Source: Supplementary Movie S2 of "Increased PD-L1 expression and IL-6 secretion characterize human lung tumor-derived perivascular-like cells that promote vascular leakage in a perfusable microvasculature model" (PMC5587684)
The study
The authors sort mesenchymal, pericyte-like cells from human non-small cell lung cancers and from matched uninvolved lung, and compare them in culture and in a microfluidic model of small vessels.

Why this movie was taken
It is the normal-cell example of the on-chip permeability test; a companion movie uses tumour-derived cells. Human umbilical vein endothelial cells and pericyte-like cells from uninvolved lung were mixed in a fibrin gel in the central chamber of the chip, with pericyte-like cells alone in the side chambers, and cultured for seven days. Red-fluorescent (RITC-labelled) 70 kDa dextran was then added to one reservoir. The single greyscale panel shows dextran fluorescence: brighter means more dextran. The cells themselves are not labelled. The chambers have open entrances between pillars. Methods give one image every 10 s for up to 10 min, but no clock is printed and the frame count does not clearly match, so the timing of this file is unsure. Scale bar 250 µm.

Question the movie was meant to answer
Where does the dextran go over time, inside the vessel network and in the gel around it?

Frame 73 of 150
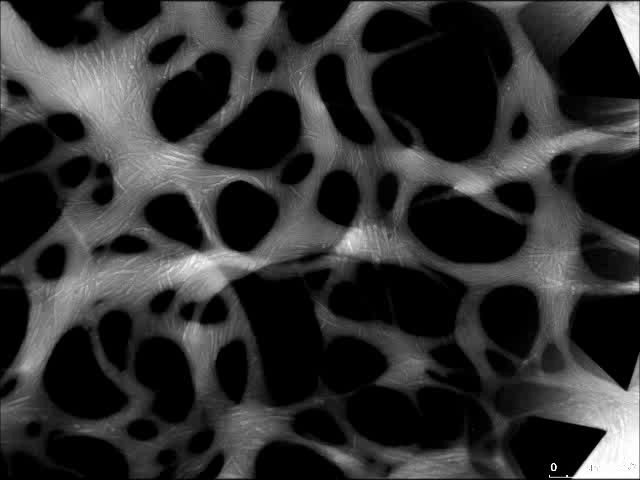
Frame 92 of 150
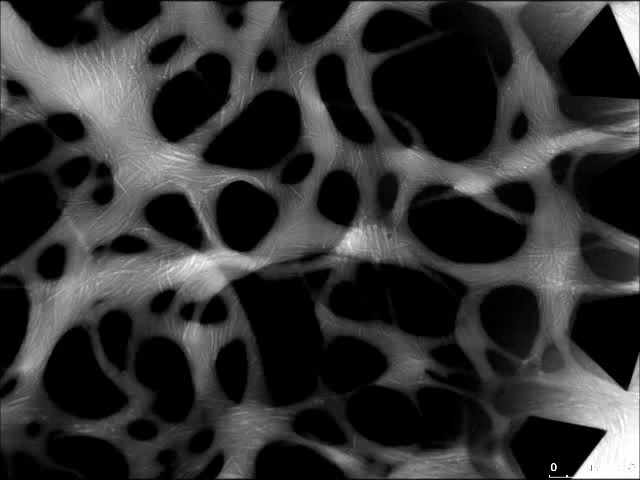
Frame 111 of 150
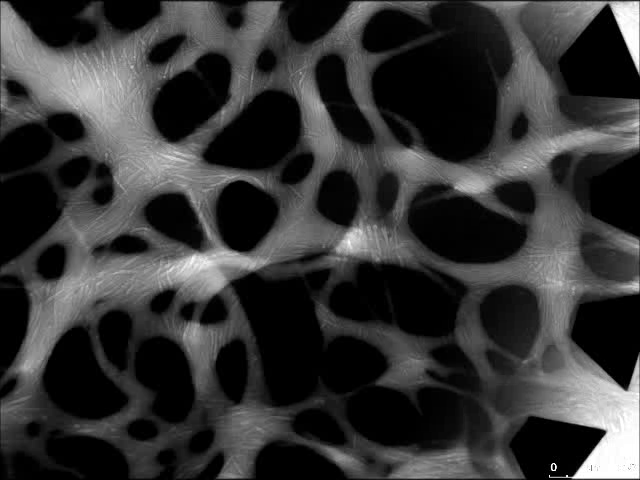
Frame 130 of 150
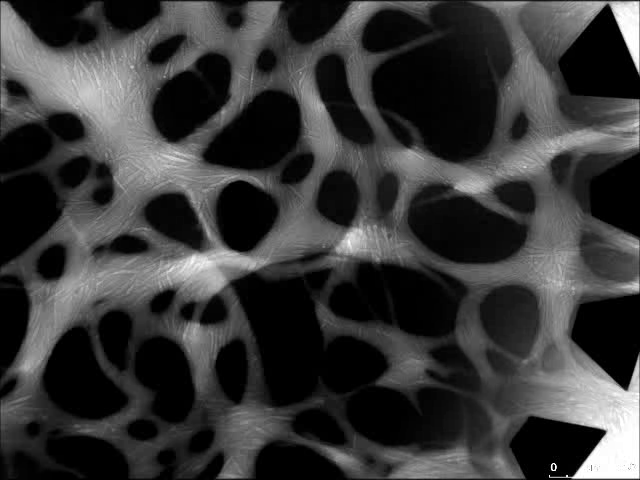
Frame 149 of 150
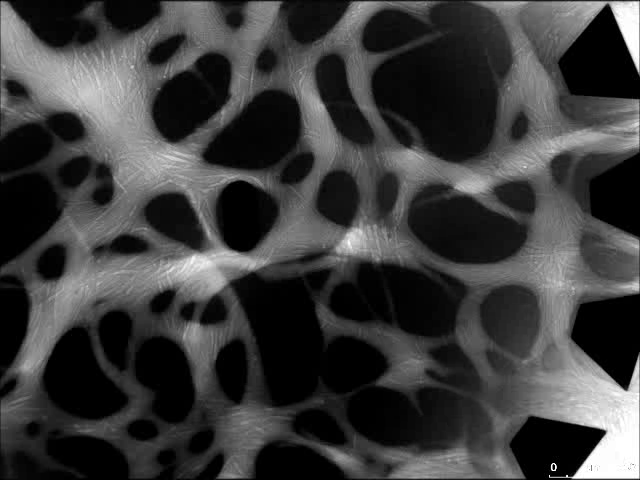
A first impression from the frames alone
A slender spur takes up tracer over minutes while its parent vessel filled in seconds. Seen: the neighbouring lumen is full by about frame 14, but this spur is barely visible then. It emerges gradually, lengthens and keeps brightening to the end, by which time it stands out clearly from the gel. Inference: a blind-ended lumenised sprout with no through-flow would fill only by diffusion, which takes minutes for 70 kDa dextran over a couple of hundred micrometres. That would make slow filling a readout of perfused versus dead-end lumens. Alternatives are tracer gathering along a pericyte-like or endothelial process, or a spur that leaks at its tip. Growth of the sprout itself in about 10 min is unlikely.

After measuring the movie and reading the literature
Some slender side-branches fill slowly with dye
In two lab-grown human vessel networks, 7 of 34 measured free-ended branches clearly filled with dye from base to tip over minutes while the vessels they join filled within seconds, most simply because they are hollow but carry little or no flow, which no stain here confirms.

Not tested here: no stain, section or beads show that the spur is hollow, and the file's blacks are clipped, so the transport law cannot be fixed. The tip did not look clearly blind.

What is seen holds up. A slender spur 210-250 µm long reaches from the left vessel into the upper gel island. The parent vessel fills within one or two images, while dye creeps along the spur: a threshold front is at 50 µm by 8 s, 94 µm by 80 s and 161 µm by 180 s (about 4 s per frame, inferred). The gel on both sides is still black. Two corrections: the near end is visible by frames 6-14, well before 62, and brightening after about frame 111 is mostly gel haze. Also, the stretch from about 113 to 202 µm half-fills nearly together.

Clipping can make a tapering object seem to lengthen. Comparing points of equal final brightness, the farther one filled later in 285 of 337 pairs in this spur and 86 of 86 in a second one. The Movie 3 spur has no such pairs, so clipping stays open there.

How common is it? Of 34 free-ended branches measured automatically, 9 were slow and base-first (6 of 28 main, 3 of 6 in Movie 3); 7 are clear by eye and two are confounded by haze. Most free ends fill fast and one runs in reverse, so this concerns certain spurs, not all free ends. With one movie per condition nothing can be said about normal against tumour cells.

The best reading, inferred, is a pre-formed narrow lumen joined to the parent with little or no through-flow (about 75%). The speed is in the range for diffusing 70 kDa dextran, but a straight-line front fits the main spur better and the fits disagree between spurs, so slow seepage remains open. The tip makes a Y against a neighbouring cusp; a connection without a pressure difference would look alike. A solid cell process that collects dye is less likely but unexcluded.

The paper does not mention it. Figure 5D shows late stills with two such spurs unmarked; its CD31 panels could not be matched to the spurs, and Figure S9 is too coarse. The nearest opened paper, PMC6510881, shows dextran entering unconnected sprouts and leaking at their tips. What remains new is the filling time course: ordinary physics, useful mainly as a caution for permeability measurements.

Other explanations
1. Uniform brightening of a tapering object under black clipping. Against: equal-plateau pairs in the two main-movie spurs (371 of 423 farther-later); rms 3.23 against 2.52 for closed-end diffusion, only a modest gap. Not excluded for the Movie 3 spur. About 5% for the main spur.
2. Slow seepage into a leaky or partly connected lumen. For: near-linear front, Y at the tip. Against: no separate plume at the tip before the general haze. As main driver about 30%; still a lumen.
3. Dextran tracking along or sticking to a solid endothelial or pericyte process. Against: tube-like profile and cone continuous with the parent; nothing in this movie stains cells, so untested. About 15%.
4. Filling from tip or gel haze: against, flanks black and base-first order to about frame 100; may add to the distal Movie 3 spur and explains two census hits.
5. Sprout growth in 10 min: 0.6 µm/s is far too fast for cell migration (established knowledge). Under 1%.
6. Drift, repeated frames, codec: drift 0.1 px or less; repeats and keyframes only quantise time.

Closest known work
Nearest: PMC6510881 (opened). 150 kDa dextran enters unconnected angiogenic sprouts from a perfused parent on a chip and leaks from their tips over 9 min; connected sprouts hold it. Same: dead-end sprouts fed by a perfused parent. Differs: collagen, larger tracer, read-out is tip leak. What is left as new: the time course of filling along the spur.
PMC6045577 (opened): blind-ended lumenised sprouts in mouse cornea contain injected dextran to the tip; no kinetics.
PMC8184799 (opened): depth of bead entry from a parent channel scores open lumens; no diffusion.
PMC2963609 (listing only): blind-ended vessels in pathological angiogenesis.
The search was short (7 title/abstract searches of open papers); the authors' earlier chip paper (their reference 20) was not found or read.

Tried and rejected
Semi-infinite and constant-amplitude diffusion fits (degenerate or poor) and reading D from the closed-end fit (D and offset trade off). First Movie 3 trace strayed past 150 µm and was replaced. Right-hand spike dropped: gel haze and parent edge contaminate it. Front exponents 0.8-1.15 depend on chosen origin, not used. Thin-ridge control is clean only in the main movie (19,315 of 23,987 pixels half-filled by about frame 14); Movie 3 gives 12,340 of 18,461 with much haze. Overlay on the CD31 panels inconclusive.

